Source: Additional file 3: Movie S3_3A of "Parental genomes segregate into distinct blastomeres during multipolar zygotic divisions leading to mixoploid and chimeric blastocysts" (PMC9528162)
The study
The authors ask how the genomes from the mother and the father are distributed to daughter cells (blastomeres) at the first division of the fertilized egg. They genotype single cells of cow and human embryos and film living cow zygotes made by in vitro fertilization.

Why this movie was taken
It is one of five example embryos from the live-imaging set. The zygote has two pronuclei and was injected with mRNA for two markers: H2B-mCherry (magenta, chromatin) and EGFP-MAP4 (green, microtubules). There is one panel with both colours merged. Embryos were imaged in 3D, in stacks of about 100 µm with steps of about 1 µm, every 10 min for up to 12 h. No clock or scale bar is visible in the two frames seen. The legend points to a spinning disk microscope, but its panel letters are inconsistent, so light sheet is possible. It is unsure whether every movie frame is a new time point.

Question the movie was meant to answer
How do the chromosomes and microtubules behave during the zygote's first division, and what does each resulting cell contain?

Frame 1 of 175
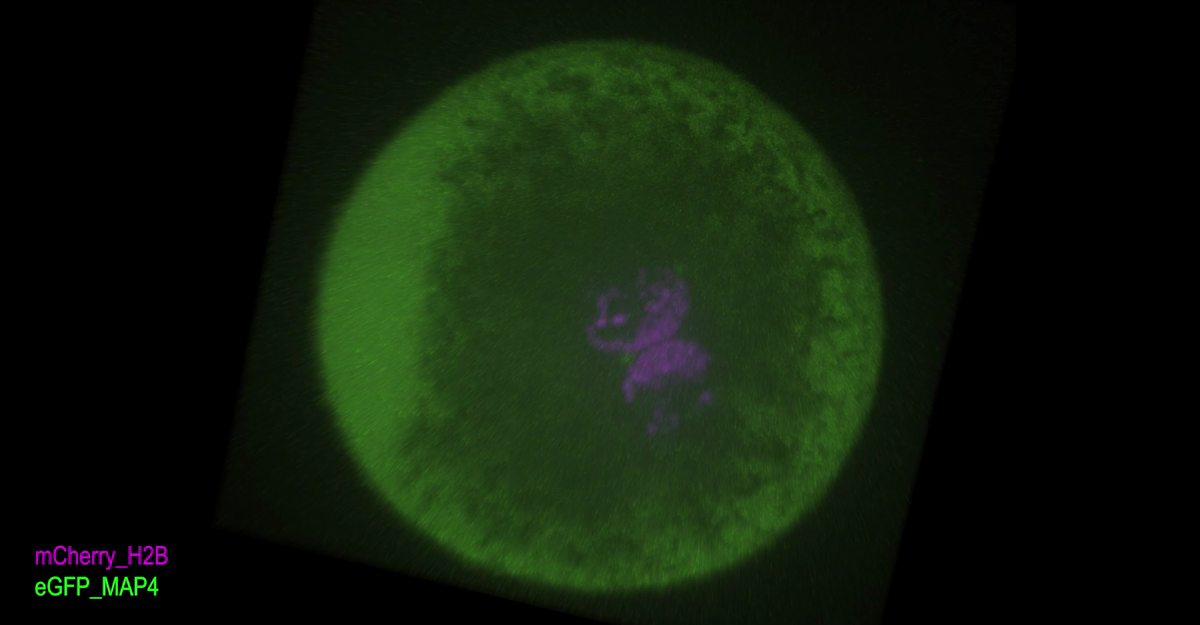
This is a one-cell cow embryo whose maternal and paternal genomes still lie in two adjoining territories. H2B-mCherry reports the chromosomes and EGFP-MAP4 the microtubules, together with unbound MAP4 in the cytoplasm. In cow and human zygotes, other work shows that two centrosomes, built around sperm-derived centrioles, usually settle where the pronuclei meet. The chromosomes gather toward that contact, and after envelope breakdown microtubules form around each parental set before joining in one bipolar spindle. If the sets fail to unite or extra poles form, whole parental genomes can go to different blastomeres, which is what the filming can reveal.

Here the zygote is entering mitosis, probably in late prophase: the chromatin has condensed into threads and lumps, with the densest masses of both groups pressed together at their border. Several strands curve around what looks like one pronuclear outline, and a few pieces lie apart from the second mass, perhaps chromosomes not yet clustered. The envelope is unlabelled, so whether it is still intact is uncertain. MAP4 shows no spindle, only a small focus at the junction, and possibly another at the far edge of one group, which may be centrosomes. The dim interior may partly reflect lipid scattering light rather than scarce MAP4.

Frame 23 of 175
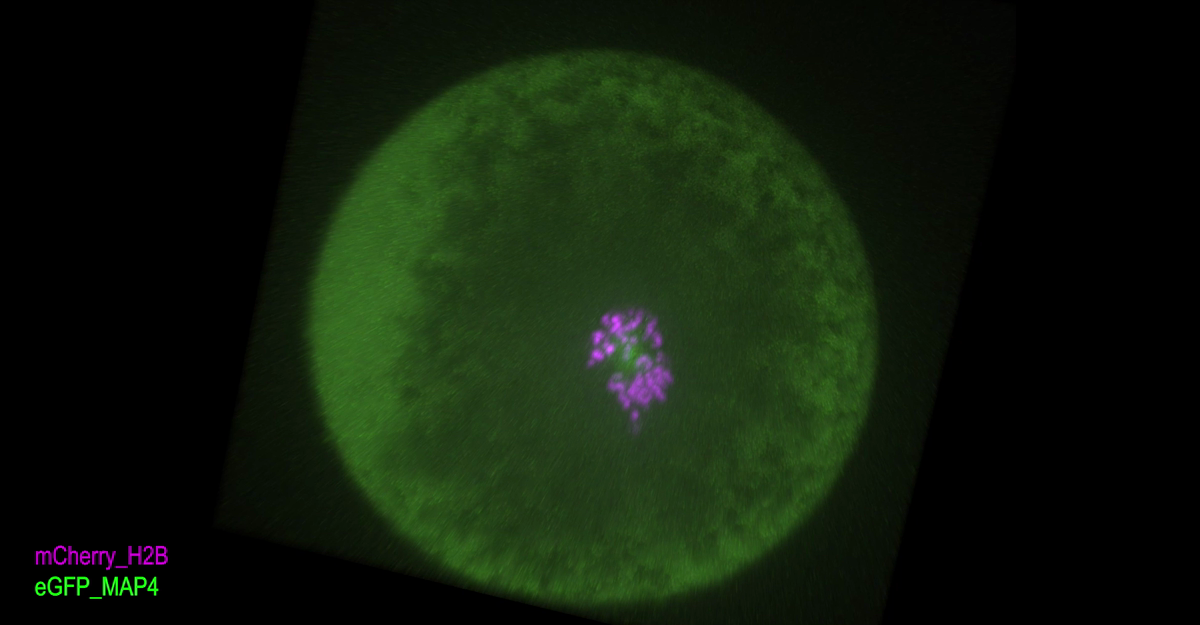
The zygote has moved into prometaphase, and its two parental chromosome sets have been drawn together around a growing microtubule mass. They did not simply stay together: the sets, pressed against each other at first, drew apart while the threads resolved into short, brighter chromosomes, opening a gap filled by the MAP4 focus. This supports the earlier idea of a microtubule-organizing centre there. The weaker focus at the far edge of one set was still present as the gap opened, then could no longer be followed. MAP4 next spread through the junction and grew many-fold. One set closed into a cap over it while the other trailed away as a column, then shortened toward it. Now both form one compact cluster around the MAP4 signal, with a small tail still outside.

The envelopes have probably broken down, so shrinking sets lost their shared contact before microtubules captured the chromosomes and motors such as dynein hauled them inward. The outlying pieces seen earlier appear to have been gathered in, so they were probably late-clustering chromosomes. Closeness is not mixing: the parental sets may still occupy separate halves, and H2B cannot tell them apart. MAP4 shows no clear pair of poles yet, so whether the spindle will be bipolar remains open.

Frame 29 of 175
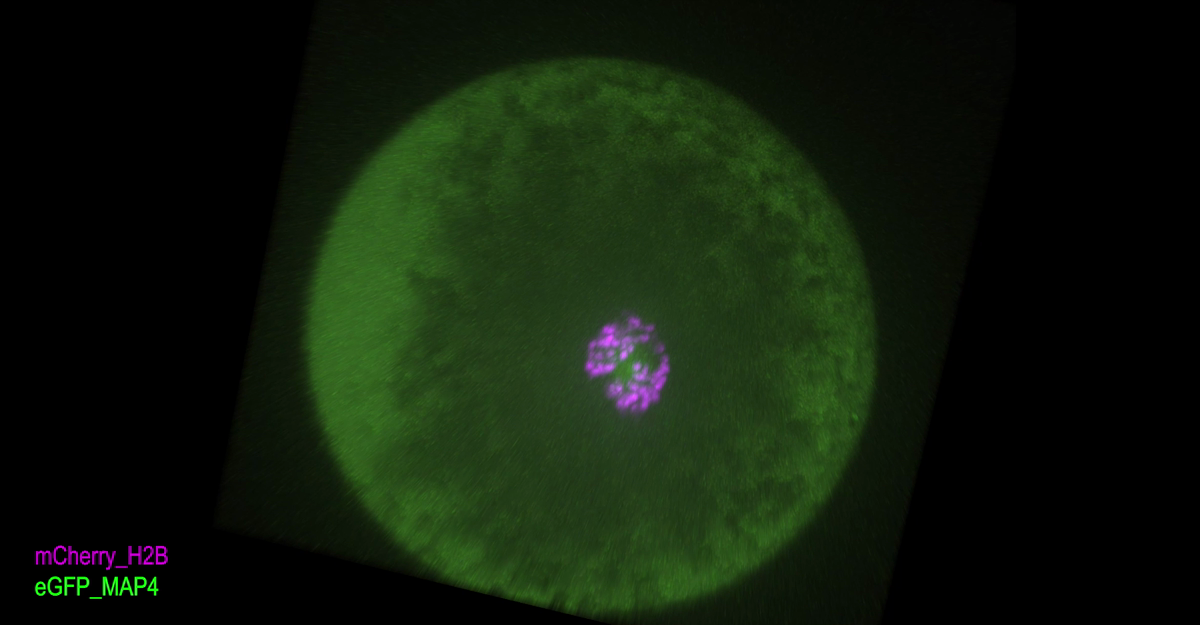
The zygote is still in prometaphase, and its microtubules have now gathered in the last outlying chromosomes. The small H2B tail is gone, and the chromosomes form a rounder, more compact shell around the MAP4 mass. This comes as one step between held frames, so it is probably one imaging interval, and the actual speed of the movement is unknown.

Dynein-driven hauling probably brought the stragglers in. The hollow arrangement suggests that chromosomes now sit on the surface of the microtubule mass, perhaps because chromokinesins push their arms outward while kinetochores capture fibres. In other mitotic cells, a similar ring precedes the metaphase plate.

The shell is not uniform: a chromosome-poor cleft containing MAP4 opens to one side between two chromosome groups. These may be the two parental sets, still only partly joined, but an early spindle seen obliquely could look the same. MAP4 still shows no definite pair of poles.

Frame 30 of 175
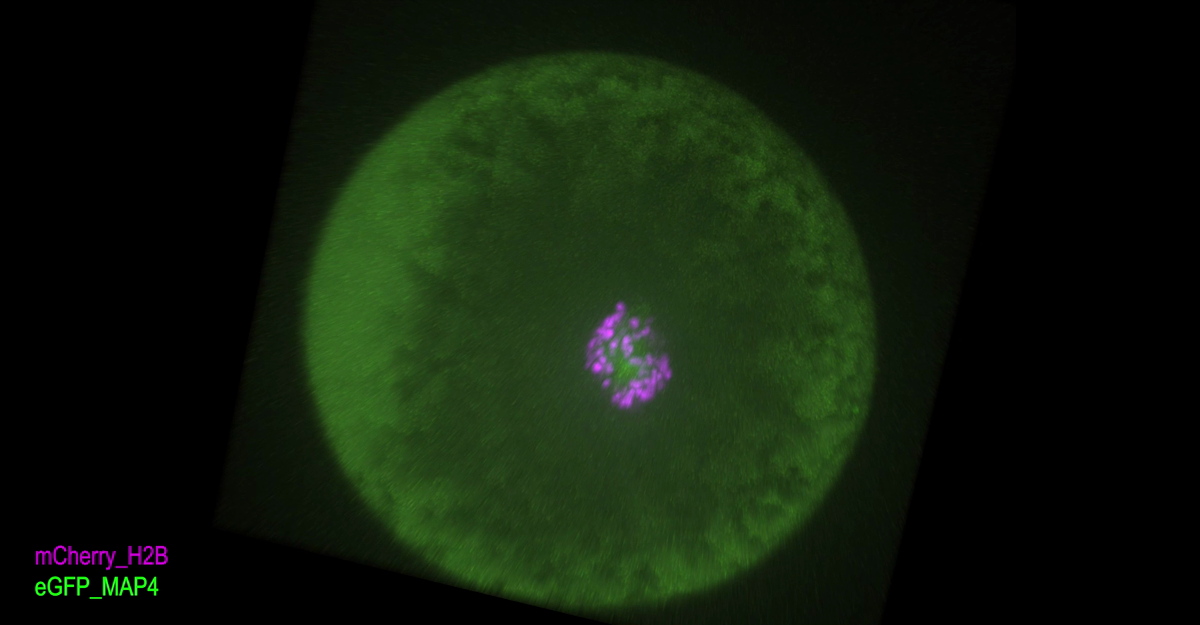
The zygote remains in prometaphase, with its chromosomes rearranging around the microtubule mass rather than lining up on a plate. The cleft that opened between two chromosome groups has largely closed, and chromosomes now bridge that side. The shell has become looser and more ring-like, with individual chromosomes better separated, several lying over its interior and one protruding at the edge. MAP4 is clearest as a patch inside the ring, and tapers from there without a break to a fainter tip at a chromosome-poor stretch on the opposite side.

Microtubules are probably still capturing, releasing and sliding chromosomes while their total mass grows and the spindle organizes, though a tilt of the whole assembly between time points could also change this view. The cleft's loss weakens it as evidence for a lasting boundary between parental sets, but does not show that they have mixed. The two ends of the MAP4 mass could be early poles of one elongating array, but separate fibres are not resolved and one end is much weaker, so this is not yet a recognizable bipolar spindle.

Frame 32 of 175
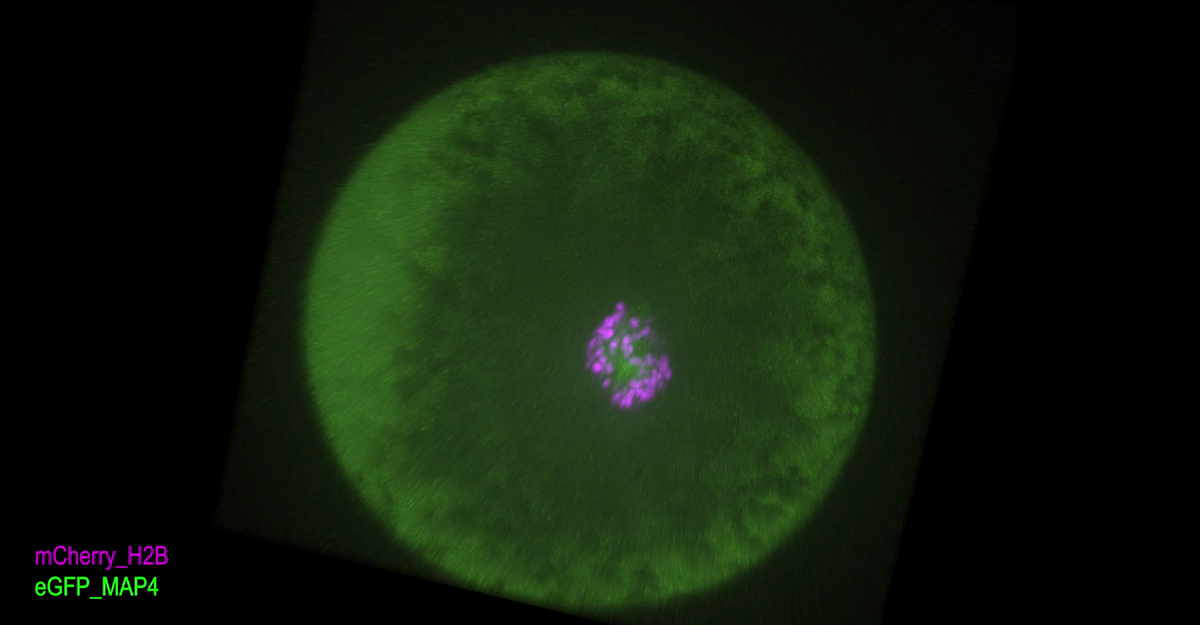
The zygote shows no visible change: it is still in prometaphase, with every chromosome in the same place in the loose ring and the MAP4 patch unchanged inside it. Even the fine texture of MAP4 in the cytoplasm matches, so this is most likely the same time point held over several frames. The stillness therefore cannot be read as a mitotic pause, such as a checkpoint delay while kinetochores wait for attachment. In a living prometaphase cell, chromosomes would be expected to shift noticeably over 10 minutes.

The open questions stay as they were: MAP4 still marks no definite pair of poles, and H2B cannot show whether the parental sets have mixed.

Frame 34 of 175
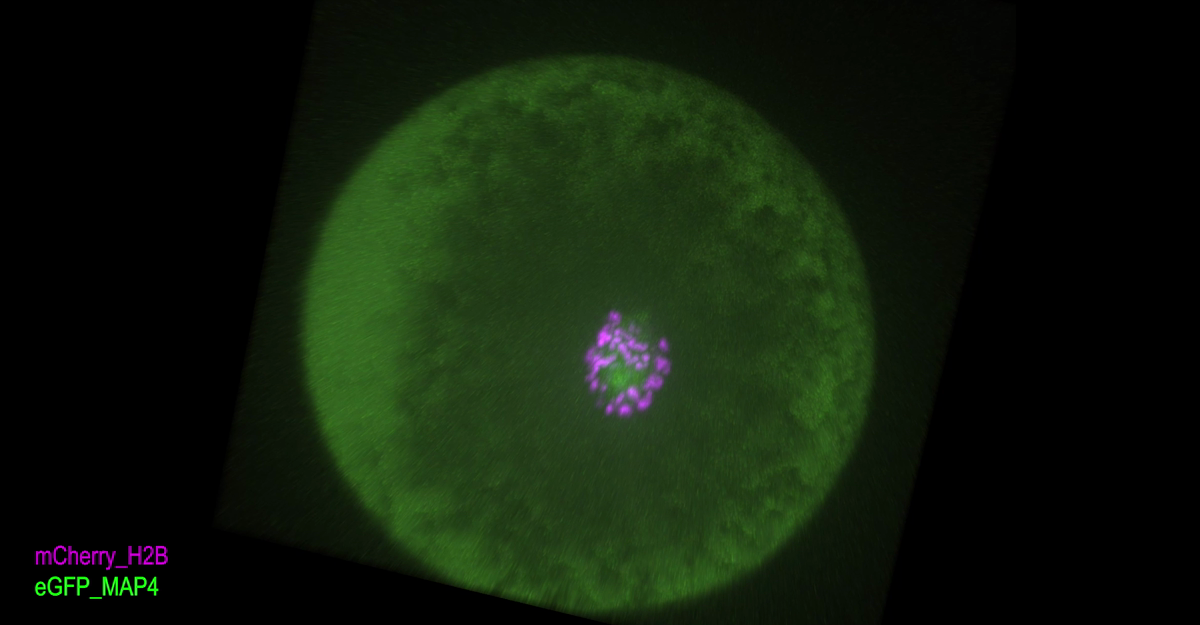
The zygote is still in prometaphase, but its chromosomes have moved again, now forming a clearer ring around a rounder, more distinct MAP4 patch. The clump that lay along one side of the ring has spread into separate chromosomes, and others now form an irregular band across the interior, beside the patch. The cytoplasmic texture has changed too, so this is a new time point, and the chromosome set kept rearranging without shrinking noticeably.

Microtubules are probably concentrating around a forming pole or in the spindle's core, while kinetochore attachments and chromosome-arm ejection hold the chromosomes at its surface. A fainter MAP4 area persists at the chromosome-poor gap, across the band from the main patch, and MAP4 runs continuously between the two beneath the chromosomes. These could be the two ends of one forming spindle with chromosomes starting to collect between them, but the ends are very unequal, and a tilted spindle seen partly end-on would also give a ring. Bipolarity and parental mixing therefore remain unresolved.

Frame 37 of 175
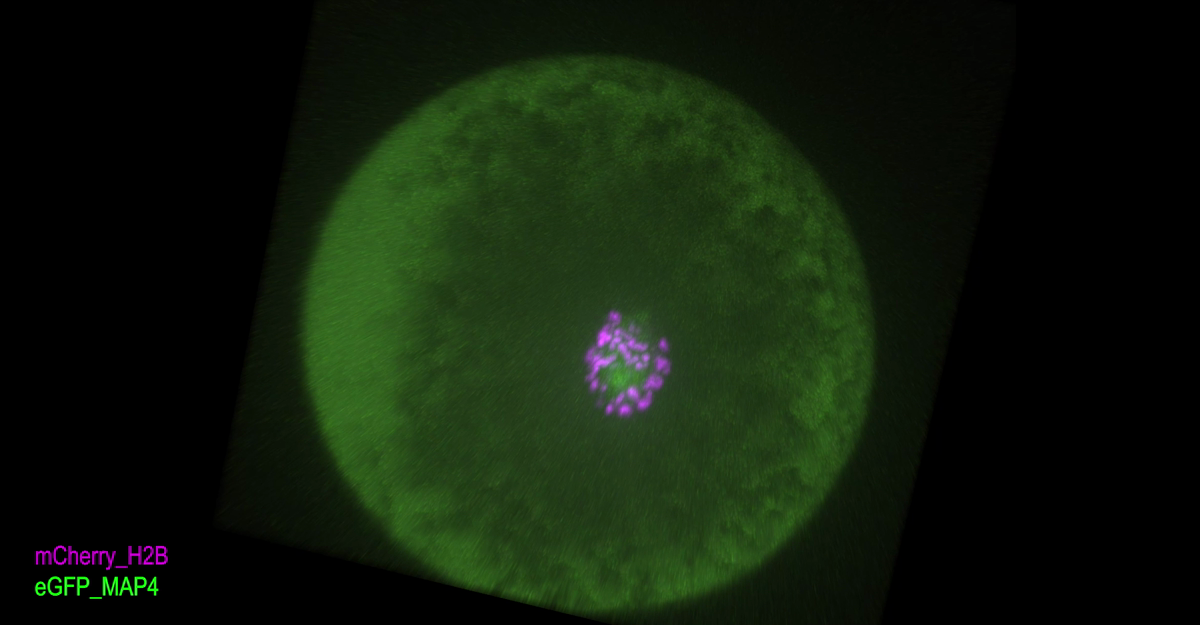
The zygote shows no visible change: it is still in prometaphase, with each chromosome in the same position in the ring and across its interior, and the MAP4 patch is unaltered beside them. The cytoplasmic MAP4 texture also matches, so this is most likely one time point held over several frames, as happened earlier. The stillness therefore says nothing about how long prometaphase lasts or whether the spindle checkpoint is holding the cell there.

The arrangement itself remains informative. The chromosomes are condensed and individually separated but not aligned on a plate, so congression is incomplete unless a tilted plate is being seen partly face-on. The main MAP4 patch and the fainter one at the chromosome-poor gap remain only candidate poles, and whether the parental sets share one bipolar spindle is still open.

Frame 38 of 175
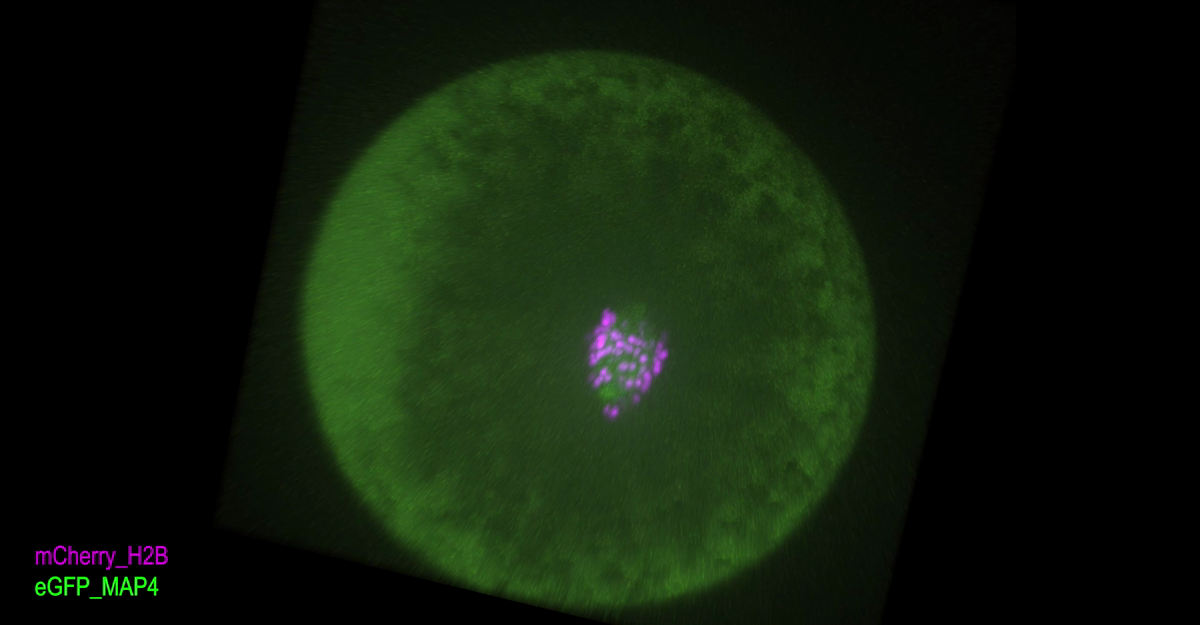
The zygote's spindle now looks bipolar in outline: MAP4 forms one elongated body about half as long again as it is wide, and the main patch has moved outward from inside the chromosome ring to one tip of it. The fainter MAP4 area at the opposite gap forms the other, still weaker tip. Most chromosomes now lie between the two, spread through the middle and along both flanks, while the arc that enclosed the main patch has largely emptied. The tips are probably poles moving apart, as kinesin-5 slides antiparallel microtubules and chromokinesins and kinetochore motors carry chromosomes toward the middle. A tilt of the spindle toward the viewing plane could produce part of the same change.

Congression is incomplete. A small chromosome group remains beyond the main patch, and a clump sits beside the other, so some chromosomes may still lack attachment to both poles. Single fibres are not resolved, and H2B cannot show whether both parental sets share this spindle.

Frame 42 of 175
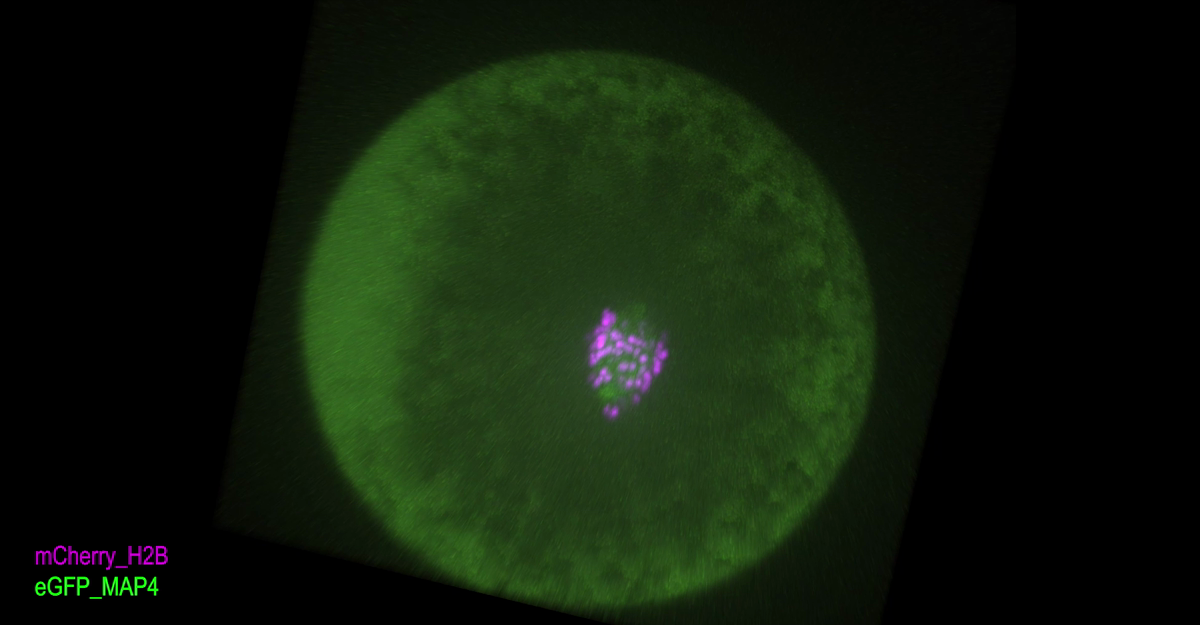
The zygote shows no visible change: it is still in prometaphase, with its chromosomes spread between the two candidate poles and the same small group lying beyond the main MAP4 patch. The chromosomes and both MAP4 areas keep their positions, and the cytoplasmic MAP4 texture matches too, so this is most likely the same time point held over several frames. The stillness is therefore no evidence that the poles have stopped separating or that the spindle checkpoint is delaying anaphase.

The recent rearrangements each came after a hold of about four frames, so each probably spans one imaging interval. Even a few minutes is long enough for chromosomes to be captured, released and moved unseen, so the path of an individual chromosome cannot be followed. Whether the group beyond the main patch will join the others, and whether both parental sets share one bipolar spindle, remains open.

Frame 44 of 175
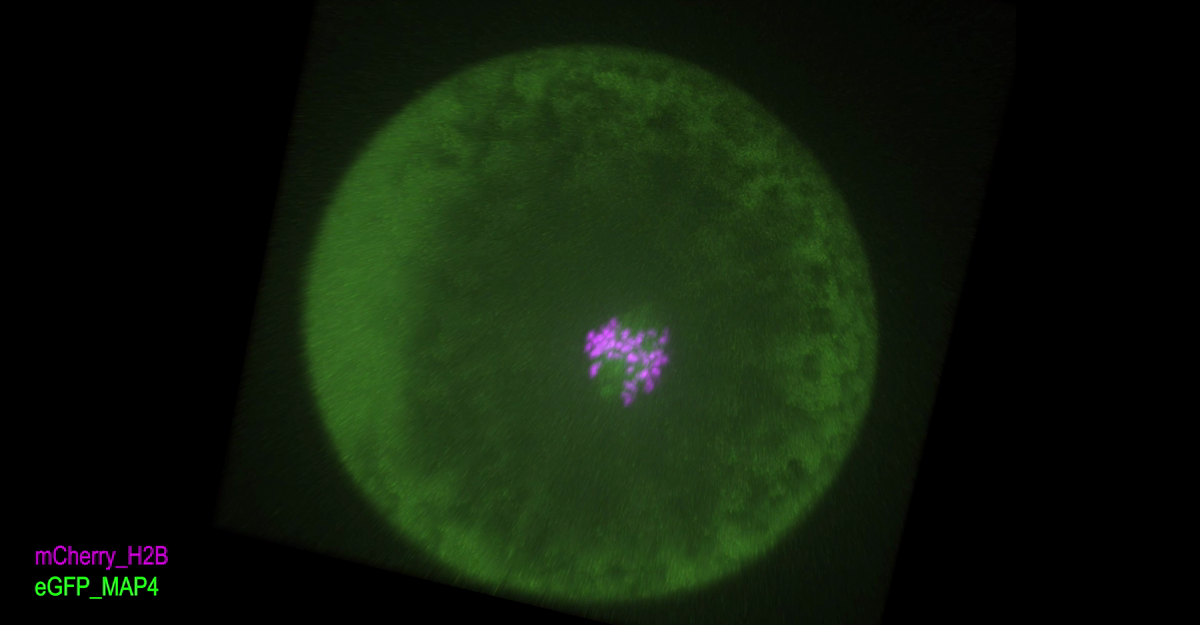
The zygote's chromosomes are congressing: most have moved into an irregular band between the two MAP4 areas, and the space around each has largely cleared. The group that lay beyond the main MAP4 patch is no longer there, and the clump beside the opposite area has drawn back toward the middle. Gathering from both sides strengthens the case that these areas are the poles of one bipolar spindle, although a tilt could contribute.

Chromosomes near a pole have probably been carried inward by plus-end-directed motors such as CENP-E and chromokinesins, then held near the middle as sister kinetochores attached to opposite poles. The cytoplasmic texture has changed too, so this is a new time point.

The plate is not finished. A trail of chromosomes still extends along one flank of the main patch, and one lies on the other flank. The band is denser at one end, but H2B cannot show whether that reflects parental origin.

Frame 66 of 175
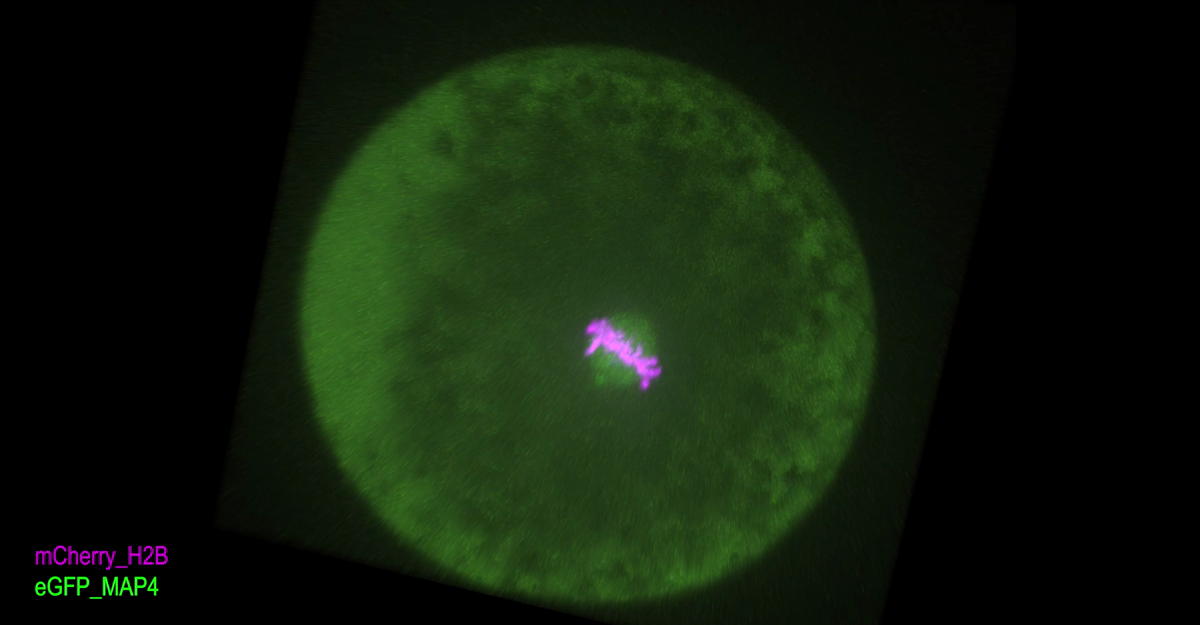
The zygote has reached metaphase, or very nearly: its chromosomes have closed into one narrow plate, with MAP4-labelled half-spindles on both faces. This settles the earlier doubt in favour of a bipolar spindle, at least in this view. Most of the gathering came early, as the loose band flattened and the trail along one flank withdrew. The plate then tightened more slowly while MAP4 strengthened on either side, probably as microtubules bundled into kinetochore fibres and sister kinetochores came under opposing tension.

The elongated MAP4 body has meanwhile shortened into a nearly round spindle with broad poles. For several time points a small MAP4 focus stood just outside each end, slightly off the spindle's axis; one is still distinct. These are probably the centrosomes: fixed and live cow zygotes show the same weakly attached, off-centre pair around a round spindle [PMC8563290].

Both ends of the plate still hook toward the same pole, so a few chromosomes there may be attached but not fully aligned. The plate persists without splitting, consistent with the checkpoint holding anaphase. A single plate suggests both parental sets share one division axis, but in that cow study most metaphase spindles could not be told apart from two fused parallel ones. H2B cannot show whether the sets have mixed.

